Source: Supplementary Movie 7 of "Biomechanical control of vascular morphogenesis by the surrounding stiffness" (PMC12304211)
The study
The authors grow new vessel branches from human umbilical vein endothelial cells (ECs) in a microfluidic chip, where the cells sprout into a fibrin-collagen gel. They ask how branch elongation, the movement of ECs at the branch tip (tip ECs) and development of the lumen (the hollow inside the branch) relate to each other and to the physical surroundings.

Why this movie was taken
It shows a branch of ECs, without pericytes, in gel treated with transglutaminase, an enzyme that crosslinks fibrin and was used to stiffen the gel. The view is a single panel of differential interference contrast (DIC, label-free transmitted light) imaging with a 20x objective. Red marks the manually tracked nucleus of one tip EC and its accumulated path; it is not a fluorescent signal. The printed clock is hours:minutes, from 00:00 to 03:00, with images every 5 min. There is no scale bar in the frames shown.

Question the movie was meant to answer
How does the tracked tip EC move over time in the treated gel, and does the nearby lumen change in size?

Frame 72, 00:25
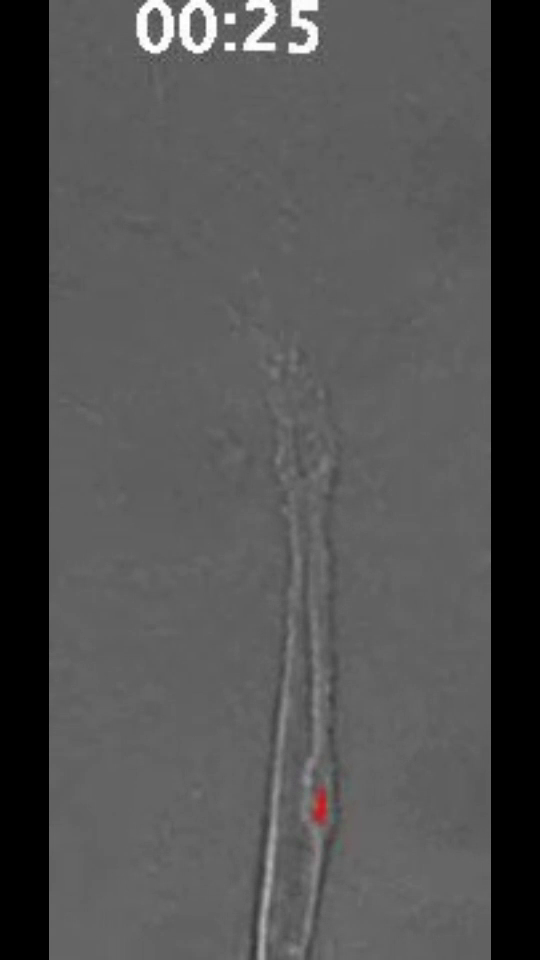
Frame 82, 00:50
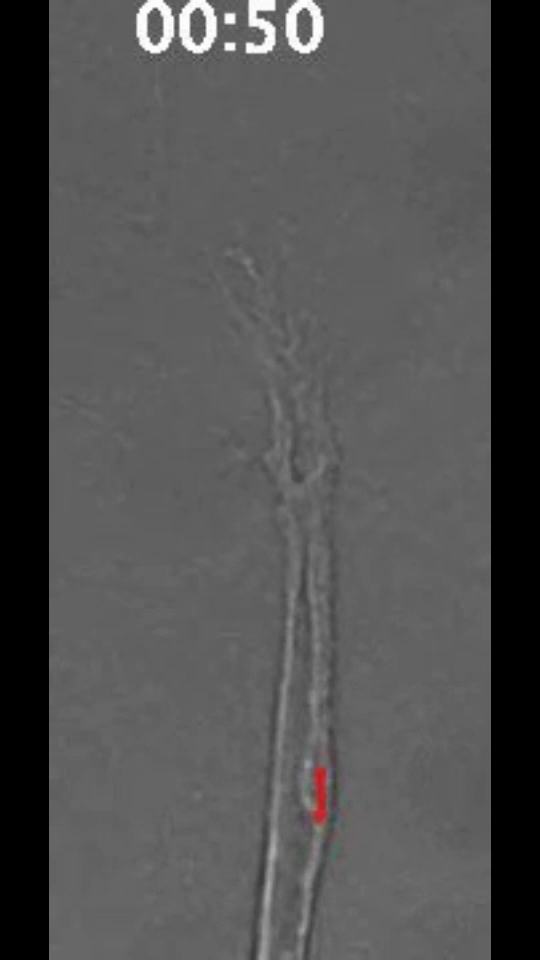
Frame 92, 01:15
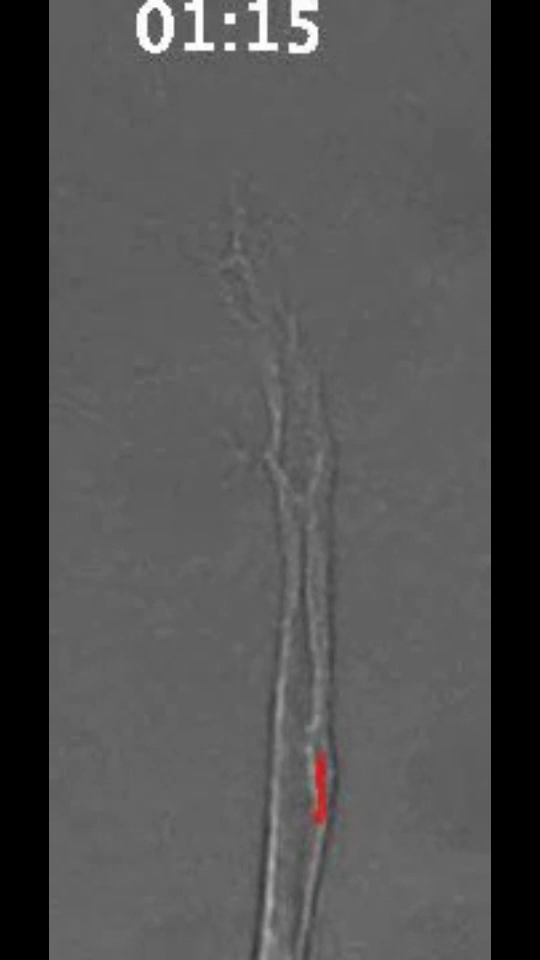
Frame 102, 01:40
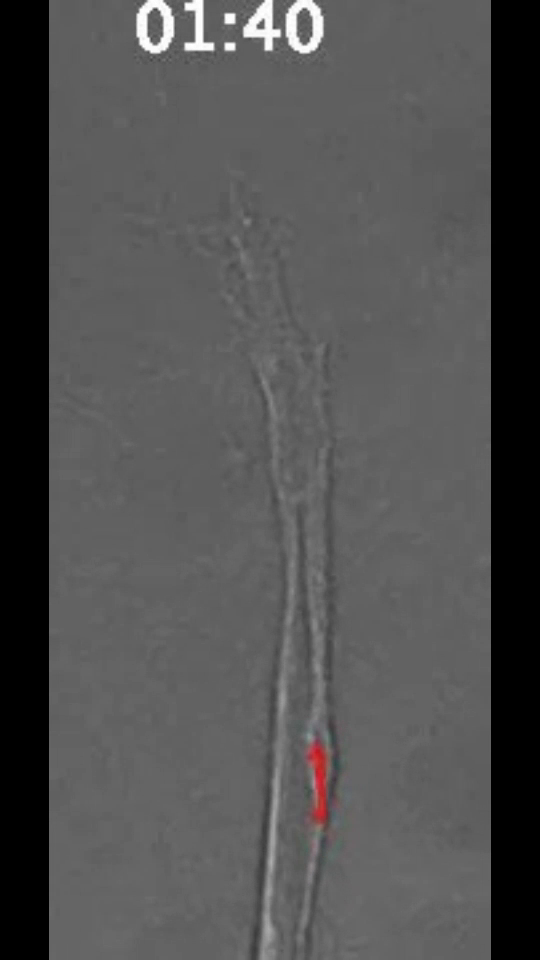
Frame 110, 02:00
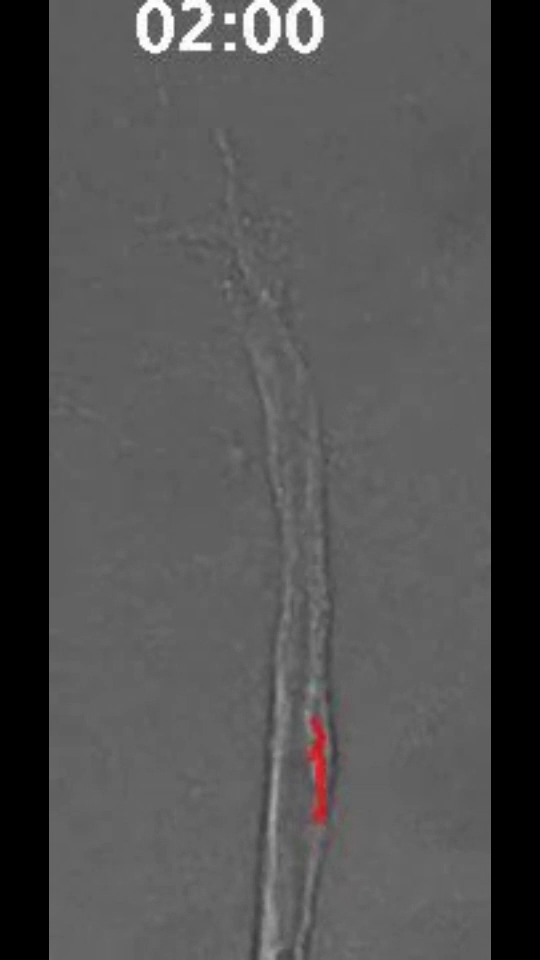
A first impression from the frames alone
A gap between two protrusive arms is incorporated into the branch instead of one arm simply retracting. Seen: two arms flank a V-shaped, later rounded gap whose base hardly moves for almost two hours. From about 01:35 the base becomes faint, and between 01:50 and 02:00 the free arm disappears as its line becomes the side wall of a longer two-walled body. Inference: the ECs may spread a thin sheet across the gap or zip the arms together around it, enclosing a former matrix space. That would lengthen the branch abruptly without pushing the old end forward. Established: sprouting ECs can clear matrix locally with proteases, so an enclosed gap could become a cavity. The alternative is that one arm retracted while the other thickened.

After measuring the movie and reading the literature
One sprout arm retracts; its base folds in
In one growing vessel sprout, the outer half of a side arm vanished within five minutes while its lower part shifted inward and became part of the sprout's wall; whether any gel was trapped could not be tested.

A growing vessel branch often probes with more than one protrusion. Here the front carries two arms with a concave line between them. The first reader proposed that the gap was taken into the branch, the free arm becoming its side wall. The recording cannot test whether gel was enclosed: there is no membrane or fibrin label and only one focal plane. This is one event in one TG-treated branch.

The fork is real, in 37 distinct images with little drift. Its base creeps back about 30 pixels and is lost between 1:45 and 1:50. The right arm reaches y about 335 until 1:55 and only about 403 at 2:00 and afterwards; the place where its tip had been drops to gel texture. That is roughly 26 micrometres in at most five minutes, on an inferred scale.

The fate of the arm differs along its length. In four of four distal rows a second line, 15 to 32 pixels inside the arm, was already there before the event and persists when the arm vanishes; the distal wall is therefore not the lost arm. In three of three proximal rows the arm's own line moves inward by about 15 pixels between 1:55 and 2:10, and its outer edge follows by some 6 to 10 pixels. There the first reader was right: the arm's line became the wall. Two intermediate rows are ambiguous.

The best account is mixed: the distal arm retracts, and the remaining base folds in against the leading arm. Some results go against it. No intermediate shortening was caught, the inner line brightens after the arm disappears, which would fit the entire arm swinging inward, and no gel recoil was detected, though that test is weak. The gap was textured above gel beforehand, suggesting cell material across it, or blur from its edges.

In two of five other movies arms are lost while a neighbour persists. In Movie 3 this was measured as tip-first loss over about 16 minutes; in Movie 6 it was only seen. Inward folding or enclosure was seen in none of the five, and none is labelled TG-treated.

The paper shows this branch before and after in Fig. 2j but analyses nuclear movement and lumen size only; Supplementary Figs 4 and 5 do the same. Loss of one of two tip-cell branches, with the sprout following the other, is published (PMC4763258), as is retraction of about 20 micrometres (PMC6946139). What remains is the inward folding of the arm's base, a modest single case. Membrane and fibrin imaging in 3D at under one minute would settle it.

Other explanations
(1) Whole arm swings onto the left body, a lateral zip (about 20%). For: proximal line moves inward continuously, inner line strengthens distally. Against: distally the inner line predates it and does not shift when the arm vanishes; the jump would be 15-32 px within 5 min.
(2) Pure retraction with no incorporation (about 5%). Against: the proximal line moves inward in 3 of 3 rows.
(3) Arm leaves focus or display artefact (about 5%). Against: neighbouring walls stay sharp and the change lasts an hour.
Separate question, compatible with any of these: (4) gel enclosed and then lost (about 5-8%): for, the base fades 10 min before the arm goes and the arm base closes in; against, the gap was already textured; not testable in DIC. (5) the concave line is a cell front or cell border over a continuous sheet (about 50%): undecidable without labels.

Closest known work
PMC4763258 (passages read), nearest: a sprout tip cell in collagen has two lamellipodium branches; over about 2 h one retracts, the other continues and the sprout turns to it. Same: two arms, one lost, sprout follows the other. Differs: beads and 3D imaging, collagen. Left as new: the lower arm moving inward to become wall in TG-treated fibrin, one event. PMC6946139 (passages read): minute-scale protrusion retraction in sprouts, one main event of about 20 micron; no fork. Abstract only: PMC12702683, tip cells extend and retract protrusions in zebrafish; PMC7005619, MT1-MMP in intussusceptive angiogenesis. Searches for fork zipping or gap closure gave no direct match.

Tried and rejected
Arm becomes the distal wall: rejected in 4 of 4 rows. My own first reading, that only a thickening stump remained and the arm did not become wall: rejected proximally, because line and outer edge both move in. Base static: no, about 30 px back. Gel recoil: none found; an injected (2,-3) px shift was largely recovered near the branch, but its x part was lost in the two far patches and compression may bias to zero. Gel-speck tracking jumped between specks, discarded. First Movie 3 arm-top metric failed (jumps between 91 and 310), replaced by band contrast. Splice and drift: excluded.

